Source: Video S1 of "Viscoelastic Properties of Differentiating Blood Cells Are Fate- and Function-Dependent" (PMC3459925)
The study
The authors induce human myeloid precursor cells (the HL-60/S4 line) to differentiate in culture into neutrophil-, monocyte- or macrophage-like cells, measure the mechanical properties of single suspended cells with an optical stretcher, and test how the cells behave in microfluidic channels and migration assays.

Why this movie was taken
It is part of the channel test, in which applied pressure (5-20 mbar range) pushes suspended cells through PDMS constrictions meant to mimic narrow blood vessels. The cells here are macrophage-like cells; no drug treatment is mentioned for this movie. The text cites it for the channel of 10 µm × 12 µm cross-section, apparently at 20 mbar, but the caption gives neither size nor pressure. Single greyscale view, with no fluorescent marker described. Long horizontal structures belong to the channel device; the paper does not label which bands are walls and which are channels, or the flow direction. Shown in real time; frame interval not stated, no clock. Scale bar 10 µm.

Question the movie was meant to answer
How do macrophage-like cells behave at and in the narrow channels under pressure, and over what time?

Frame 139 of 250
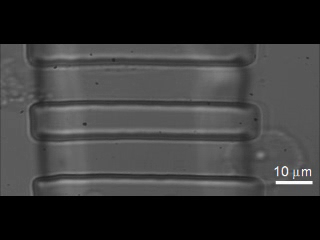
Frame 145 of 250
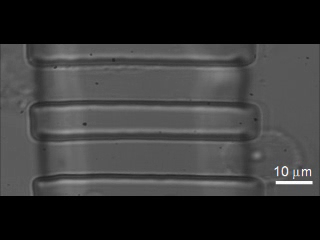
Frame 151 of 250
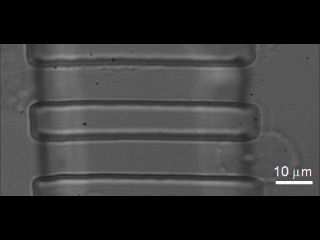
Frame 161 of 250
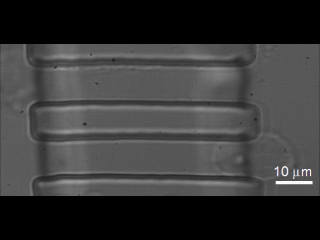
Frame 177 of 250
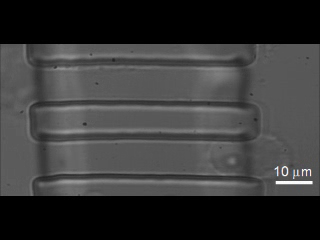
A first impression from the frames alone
A cell lodges over residue left by earlier material: one passage may make the next stickier. Seen: material crossing around frames 135-138 leaves a strip along the wall that lasts until about frame 199. The next body covers most of the passage in about one frame, then almost stops with its body over the strip's stretch. The first cell crossed the same stretch before any strip existed and did not stop. Inference: shed membrane, cytoplasm or adhesive matrix could act as a brake, so capture would depend on the passage's history as well as on cell mechanics. Alternatives: this cell is larger or stiffer, a geometric step lies near the pale exit-side band, or the mass outside the exit raises downstream resistance. There is only one such event.

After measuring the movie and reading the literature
Cell stalls beside residue; residue probably not brake
One macrophage-like cell stalled deep inside a narrow channel, beside a thread left by an earlier cell, but material next to the thread kept creeping forward at least as far as material on the opposite side, so the single event does not show that the thread was the brake.

First, what could not be tested. Whether residue slows later cells needs clean and soiled macrophage channels compared; here there is one event, and the only other movie shows monocytes without visible residue. A control of my motion test in the lower-passage cell also failed for lack of contrast.

What is seen is mostly as described. Three bodies use the upper passage. The first deforms at the mouth for about 14 frames, then crosses in about two. The second crosses in frames 135-138, sheds a beaded strand along the upper wall and parks outside the exit. The strand stands out clearly, 3.4-4.5 grey levels rms against 0.4 before, with 1.0-1.4 in the other passage. It does not end at frame 199 but stays fixed ahead of the third body to at least frame 245. The third body appears at frame 199 without resolved motion, fills the channel, and nearly halts with its front about 48 um past the entrance. So 0 of 2 bodies stalled mid-channel before the strand, and 1 of 1 after.

If the strand held the cell, material beside it should lag. Instead that material moved 6 to 17 px in frames 203-243, against 3 to 4 px along the opposite side, where the separately tracked granule agrees. The contrast is strong in the rear and weak at the front (6.1 against 3.7 px). These are internal granules, so a pinned membrane remains possible. The strand also covers over half the passage, which makes overlap unremarkable.

Wall spacing is constant and pressure persisted, since the lower cell kept creeping. That cell stalls at its entrance with no visible residue ahead. The mass at the exit changes when the third body arrives, so downstream resistance is a live rival, though a gap separates the two.

The best account is ordinary: large, stiff macrophage-like cells (Fig. S3) are held by contact with a tight channel. Which wall or force acts is untested. The paper says they could hardly pass. Methods S1 says macrophages slip quickly through the remainder and that adhesion is eliminated, citing this movie; one of three bodies is an unmentioned exception, too few to overturn a mean. Nearest opened work is friction-dependent passage (PMC4585905), with filter fouling (PMC5529452) and shedding in constrictions (PMC12376581). What remains new is one example, not a mechanism.

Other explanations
1. Residue as brake (about 15%). For: order in time and overlap; 0 of 2 earlier bodies stalled, 1 of 1 later. Against: material next to the strip moves at least as far as the rest, strip undisplaced, overlap expected from its length, n = 1. Not excluded: membrane pinned at the strip with cytoplasm flowing past; at the front the side-to-side difference is only 6.1 against 3.7 px. The required tests (clean against soiled macrophage channels, labelled membrane, passivated walls) cannot be run on these movies.
2. Second body parked at the exit raises downstream resistance (about 17%). For: present f139-250; its image changes sharply at f199-203 (exit rms 1.4 to 3.8 to 6.1) and then drifts toward the exit, so the two are hydraulically coupled. Against: visible gap of ~30 px (8 um) to the arrested front; a blocked exit should not have admitted the body quickly. The recoil may follow loss of the jet.
3. Geometric step (about 4%). Against: wall spacing 40-41 px from x 45 to 225; two bodies passed the same place. Channel height is not visible.
4. Pressure drop or cut (about 4%). Against: lower granule continuous across f198-199 (268.9 to 268.8 px) and still advancing. A few dropped frames are possible.

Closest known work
Nearest, PMC4585905 (passages opened): passage through constrictions depends on stiffness and cell-surface friction; poly-L-lysine coating lowers transportability. Same: wall surface affects passage. Differs: deliberate coating, not residue from a cell.
PMC5529452 (passages opened): leukocyte microfilters clog and foul and adsorbed cells raise resistance. Same: passage depends on history. Differs: whole cells, filters.
PMC12376581 (passages opened): tumour cells, and monocytes, shed large fragments in capillary-sized bifurcations. Same: shedding under constriction. Differs: passages read concern the shedding cell's own transit.
PMC8877651 (passages opened): narrow-channel transit model with friction; size outweighs elasticity.
PMC3459925 (source, opened): same movie, no residue effect.
PMC8230032 and PMC3656870 (abstract openings only): leukocyte tethers.
Left as new: one visible example of a shed strand, and one deep stall not mentioned by the paper. No new mechanism.

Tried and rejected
Wall-narrowing: spacing constant. Global pressure loss: rejected by the lower cell. Long splice: rejected by granule continuity, though the arrival is unrecorded. Row-wise motion in the lower cell as a no-strip control: FAILED, biased to zero at low contrast, although a 5 px shift of a whole frame was recovered. Strip matching behind the body after f205: correlation ~0.4, unused. Row-wise rear edge by threshold: too noisy. Residue in S2: none seen, limited sensitivity.

